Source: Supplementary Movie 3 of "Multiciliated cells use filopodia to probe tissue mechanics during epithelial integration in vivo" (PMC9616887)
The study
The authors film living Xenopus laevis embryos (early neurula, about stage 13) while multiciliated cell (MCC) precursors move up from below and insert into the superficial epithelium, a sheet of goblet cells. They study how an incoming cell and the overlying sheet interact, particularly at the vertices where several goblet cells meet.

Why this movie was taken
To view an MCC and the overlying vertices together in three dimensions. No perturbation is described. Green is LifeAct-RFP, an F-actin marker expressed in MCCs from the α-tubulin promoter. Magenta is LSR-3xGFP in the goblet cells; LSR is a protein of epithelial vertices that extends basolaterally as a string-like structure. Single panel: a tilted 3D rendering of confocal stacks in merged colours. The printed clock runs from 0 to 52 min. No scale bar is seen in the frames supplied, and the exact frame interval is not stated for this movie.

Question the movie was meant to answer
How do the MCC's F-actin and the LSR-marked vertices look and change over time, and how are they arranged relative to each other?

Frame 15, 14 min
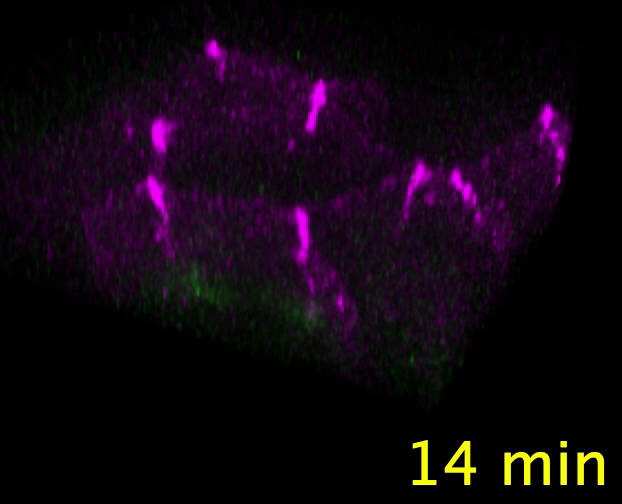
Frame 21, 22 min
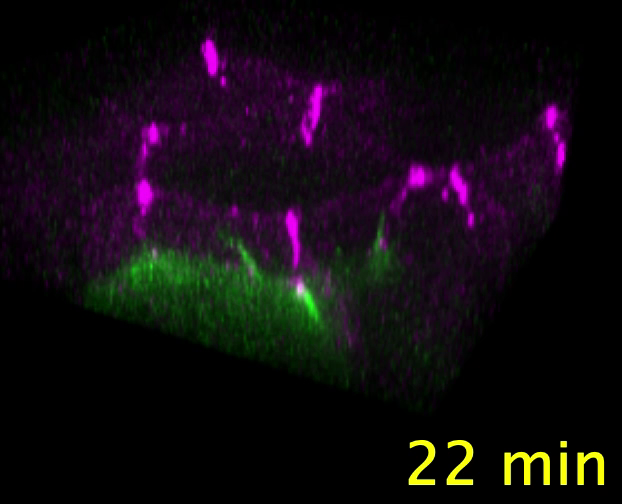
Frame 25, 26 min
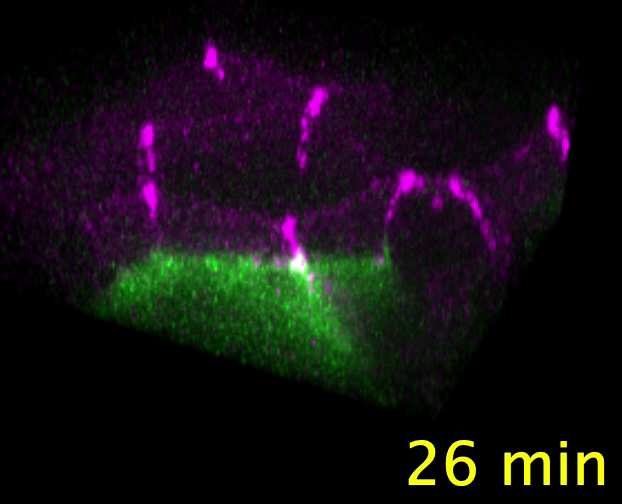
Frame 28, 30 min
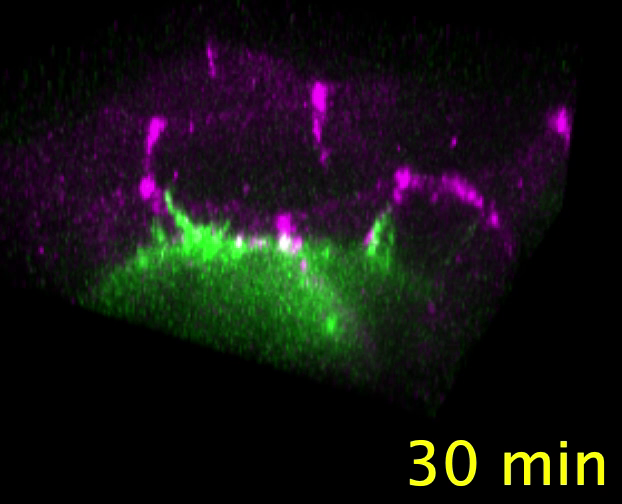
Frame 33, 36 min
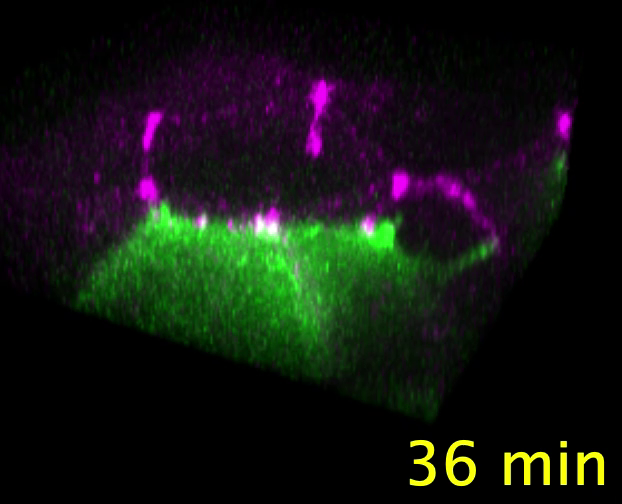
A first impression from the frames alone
A new spot of LSR and F-actin appears away from any LSR head, where a free MCC finger stood minutes earlier. Frames: at 22 min a thin MCC finger rises between the two vertices, not toward an LSR head. At 24-26 min faint F-actin and LSR puncta lie near the same place. By 28-30 min a compact spot of overlapping F-actin and LSR sits there, separate from the main overlap. Inference: the finger may have gathered LSR at an ordinary goblet cell contact, or carried an LSR fragment there. If so, the MCC would create an LSR-rich attachment site as well as using existing vertices. Known: LSR normally concentrates at vertices, so a stable spot along a border would be unusual. Identity across 2 min steps is not certain.

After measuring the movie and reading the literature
Adhesion-protein dots form along one rising cell's front
In one filmed frog embryo cell pushing up beneath the skin sheet, several dots of the corner protein LSR appear along its actin-rich front, between the sheet's existing corners; the label is probably in the rising cell too, so they are most likely partly its own LSR, much as the paper already shows, and it is not shown that an actin finger created them.

What cannot be shown comes first: which cell owns the LSR, and whether a finger made the spot. Both need two-colour LSR and faster imaging. Everything below concerns one cell.

LSR does appear where there was none. Between the lower paired vertex and the main vertex, peak LSR is 59-86 for 14 min, 146 at 26 min and 249 at 28 min, in a compact spot overlapping F-actin. Many frames are duplicates. Supplementary Movie 13 shows the same cell from the side: F-actin changes match at a 2 min offset (r 0.73). There the spot lies 4.3 um from the main LSR string. A very bright actin bush has little LSR, so this is not bleed-through. The observation is confirmed.

The story told about it is weaker. The spot belongs to a row, visible along a goblet border in Fig 2a and Supp Fig 6i. The finger's base already carries weak LSR at 22 min, but steps from finger to spot match the spacing between spots. In a lag test, raised F-actin precedes LSR slightly at 2, 4 and 8 min, not at 6, uncorrected for 18 tests. Overlap with F-actin exceeds chance in 8 of 19 time points, so not in 11, and the LSR pattern persists only weakly.

Whose LSR is it? The caption says goblet cells; the Methods say LSR-3xGFP mRNA by default, which the MCC can also carry. MCC-only LSR decorates MCC fingers in Movies 4 and 6. Goblet-only Movie 7 has no such mid-front spot, but it is short, and goblet-only Supp Fig 2f has a small off-string spot. I favour largely MCC-owned clusters (about 55%), then goblet LSR gathered at a three-cell contact (about 25%; both may occur), then string fragments, as in Movie 8.

The paper covers most of this: LSR on filopodia, proposed recruitment to the leading edge, off-vertex spots visible in Supp Fig 2d, and these very puncta in Fig 2c without comment. The nearest other paper opened, PMC12505278, has tricellulin foci on two-cell junctions, without LSR. Left as new is only the unproven idea that an MCC seeds LSR sites on an ordinary border; five searches found no such report.

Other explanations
1. Goblet LSR gathered where the MCC touches a two-goblet border, making a three-cell contact line (about 25%; may coexist with the best explanation). FOR: LSR and F-actin line up along the border in XY, Fig 2a at 30 min and Supp Fig 6i at 32 min, while most borders away from the MCC are faint; goblet-only off-string spot in Supp Fig 2f. AGAINST: none mid-front in Movie 7.
2. LSR fragments pulled from the main string (about 12%). FOR: goblet-only Movie 8 leaves an LSR piece below the string after a pull. AGAINST: the first bright spot is 4.3 um away with no resolved path.
3. Hidden pre-existing vertex or tail superposed by the rendering (about 5%). AGAINST: absent in the box before 18 min, present in XZ, no third vertex on the border in Fig 2a.
4. Noise or bleed-through (about 3%). AGAINST: z 21, consecutive distinct frames, two views; the bright F-actin bush at 30 min (216-253) has LSR only 116-123.
Finger causes spot, tested by lag in this one cell: F-actin above the front precedes LSR at the same place at +2 and +4 min (r 0.087, 0.065; both p 0.028) and +8 min (r 0.111, p 0.005), but not +6 min (p 0.32); the reverse lags are not significant (p 0.08-0.84). 18 lag tests uncorrected, effects tiny, and F-actin at the front gives +4 min only. Hint, not proof.

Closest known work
PMC9616887 (source, opened): same cell and probe, LSR on filopodia and MCC leading edge; does not describe spots between vertices as attachment sites.
PMC12505278 (opened, passages; nearest other): in MDCK, blebbistatin gives tricellulin foci along two-cell junctions, without LSR enrichment; shares the idea of vertex protein in foci off vertices, differs in protein, cause and absence of an incoming cell.
PMC12274442 (opened, keyword passages): Xenopus MCC emergence; the keyword hits were only in references.
PMC6894751 (abstract only): Drosophila Sidekick at vertices during intercalation. PMC6773211 (abstract only): Pyk2 and LSR localisation.
Left as new after these: only the unproven idea that the MCC seeds LSR sites on an ordinary border; five searches found no such report.

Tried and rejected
Bleed-through, noise, rendering overlap: rejected. Finger-to-spot tracking: failed, steps of 1.1-1.7 um equal the spot spacing. Lagged correlation: weak hint, inconsistent across lags, uncorrected. Movie 13 as a repeat: rejected, same cell. Goblet-only LSR as a clean negative: weak. Deep-spot count over time: not used; already 2-6 per frame before the MCC arrives, from string ends, with no clear rise. One lasting spot: not claimed, self-persistence is low.

